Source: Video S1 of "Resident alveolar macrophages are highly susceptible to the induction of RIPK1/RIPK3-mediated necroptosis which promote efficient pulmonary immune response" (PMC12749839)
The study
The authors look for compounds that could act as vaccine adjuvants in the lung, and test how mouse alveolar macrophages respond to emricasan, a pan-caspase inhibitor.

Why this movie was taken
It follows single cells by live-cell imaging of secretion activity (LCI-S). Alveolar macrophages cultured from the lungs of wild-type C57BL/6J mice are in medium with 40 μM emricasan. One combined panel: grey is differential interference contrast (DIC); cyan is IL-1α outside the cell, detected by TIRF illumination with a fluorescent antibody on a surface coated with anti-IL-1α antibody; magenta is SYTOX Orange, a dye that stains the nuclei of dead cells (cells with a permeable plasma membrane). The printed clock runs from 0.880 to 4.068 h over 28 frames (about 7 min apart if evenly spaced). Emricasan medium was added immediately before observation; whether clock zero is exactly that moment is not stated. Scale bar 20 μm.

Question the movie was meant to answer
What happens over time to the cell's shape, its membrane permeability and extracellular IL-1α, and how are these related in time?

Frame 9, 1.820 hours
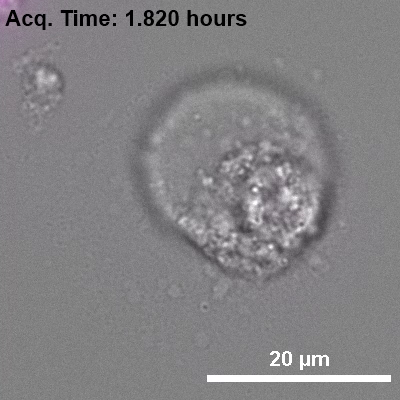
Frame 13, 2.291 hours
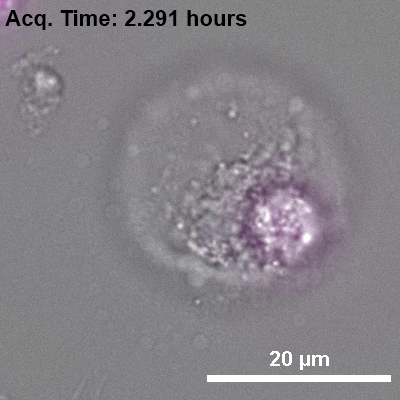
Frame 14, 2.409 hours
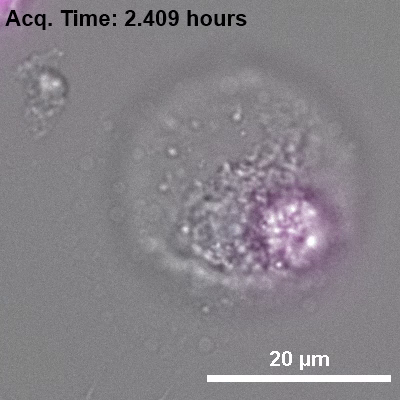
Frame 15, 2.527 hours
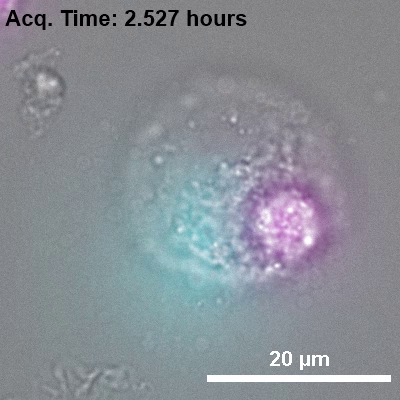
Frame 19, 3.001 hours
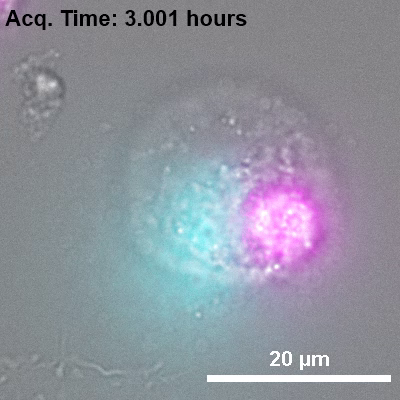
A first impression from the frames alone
IL-1α burst, faster dye entry and the end of swelling fall within one or two frames. Seen: within about 7 min IL-1α goes from a trace to a strong patch, the nuclear SYTOX rise steepens, and the balloon stops widening and later shrinks. Inference: these look like three readouts of one second membrane event, not a steady continuation of the first leak. Rising membrane tension could trigger it: the balloon reaches its widest point, a larger lesion opens, and the trapped proteins that drew in water escape.

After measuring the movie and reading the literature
Dying macrophage's balloon shrinks as IL-1α bursts out
In the single dying lung macrophage filmed (1 of 1 cell), dye leaked in for about half an hour while the cell ballooned; then, within one or two 7-minute frames, IL-1α appeared strongly outside, dye entry sped up about two- to three-fold and the balloon began to shrink, but whether one new membrane opening caused all three was not tested.

This rests on one cell, and the decisive tests (many cells aligned on release, osmotic protection, faster imaging) cannot be run: the paper has one movie.

The macrophage rounds up, blebs and balloons under emricasan. SYTOX enters its nucleus clearly from frame 10 (1.94 h), while IL-1α outside stays near background for another half hour. The first reader saw the IL-1α burst, faster dye entry and the end of swelling within one or two frames. The pixels confirm that.

After unmixing the composite, the IL-1α patch rises from 3 to 54 units between frames 14 and 15, about 70% of its final level. Nuclear dye entry steepens threefold in the core and about twofold around it; a bend at frames 13-14 fits better than an equally flexible smooth curve in four of four regions of this one nucleus. The balloon's radius falls by 4-4.5% from frame 14 to 15, and is 12% below maximum at the end. The net fall between frames 13 and 15 appears in 180 of 180 tracking settings.

Some measurements go against exact simultaneity. Without drift correction the maximum is at frame 13 in 72 of 90 settings, and in 19 of 90 the largest fall is later, into frame 19. The outermost dye ring bends at frame 13. Growth had been slowing since frame 10, and a weak IL-1α trace precedes the burst (Fig. 2A at 144 min). Frame 14 is shifted by 4 pixels, and the dead-cell control is noisy, although debris sharpness is constant.

The likeliest reading is two-step permeabilisation: a leak that admits dye and swells the cell but retains most IL-1α, then a larger opening. One lesion population growing past a threshold remains a serious rival. That a single event causes all three changes is inferred; that membrane tension triggers it is untested, since a near-plateau before release also fits osmotic balance.

The source paper already says in words that dye uptake is followed by a permeability increase giving IL-1α release, and Fig. 2A shows the jump. It does not report the dye bend or the deflation; Figs 1 and 3, S5, S7 and the original data add no single-cell traces. The nearest paper opened shows the same sequence, including contraction after lysis, in pyroptotic macrophages (PMC6294780); the same imaging method gave 7-minute HMGB1 bursts in necroptosis (PMC6203740). What remains new is the alignment in one necroptotic alveolar macrophage: a new case of a known kind, of modest interest. The authors' 16 fields per chamber could test whether it recurs.

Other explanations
1. Continuous growth of one lesion population crossing the size that IL-1α needs, with no distinct second event. For: slowing growth from f10, IL-1α trace f10-14, outer ring bend at f13, peak radius at f13 without drift correction. Against: equal-parameter smooth fit is worse in 4 of 4 regions; IL-1α step about 70% in one frame. 0.27.
2. Detection: earlier IL-1α leak seen late because of display floor, capture or antibody binding. For: display floor unknown; cyan needs surface capture. Against: SYTOX and radius change in the same one or two frames; the IL-1α-only row of Fig. 2A also jumps. 0.06 as full explanation.
3. Focus, exposure, bleed-through or frame jump. For: f14 jitter of 4 px, noisy corner control. Against: debris sharpness constant; magenta in the cyan patch 5.3 to 6.3 while cyan rises 51; the fall holds across f13-15 without f14. 0.02.
Executor (NINJ1, more MLKL pores, passive rupture) is not distinguishable here: PMC10657445 finds NINJ1 not needed for necroptotic permeabilisation in its cells; PMC12779560 finds mouse Siglec12 dispensable.

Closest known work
Nearest: PMC6294780 (opened by passages): single pyroptotic macrophages; restrictive permeability, swelling up to 50%, sudden rupture with protein permeability, contraction after lysis, 16-26 cells for volume. Same sequence; differs in pyroptosis and in using SYTOX itself as the lysis marker.
PMC6203740 (opened by passages): same LCI-S method in necroptotic L929 cells; HMGB1 release in burst (7.1 min) or sustained (109 min) mode. Differs in cargo and cell; no size or dye slope aligned to release in the passages read.
PMC10657445 (opened by passages): swelling triggers NINJ1 oligomerisation, PEG4000 delays permeabilisation, not needed in necroptosis.
PMC12779560 (opened by passages): SIGLEC12 in human, not mouse, necroptotic rupture.
PMC11527205 (abstract only): NINJ1 and fragility under stretch.
Left as new: only the alignment of IL-1α, dye slope and size in one necroptotic alveolar macrophage. PMC search is limited to openly licensed titles and abstracts.

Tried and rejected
Half-maximum nuclear segmentation included haze. Dynamic-programming rim trace failed at f16 (101.8 px, jumped inside); replaced by sector tracking and a 180-setting check. Exponential fit of SYTOX is clip-limited. DIC rim contrast as a refractive-index readout was inconsistent between sectors. Nucleus shift at f14 is frame jitter. Rejected after the recheck: 'maximum size exactly at f14' and 'all three in exactly one frame', both dependent on drift correction or on the region.

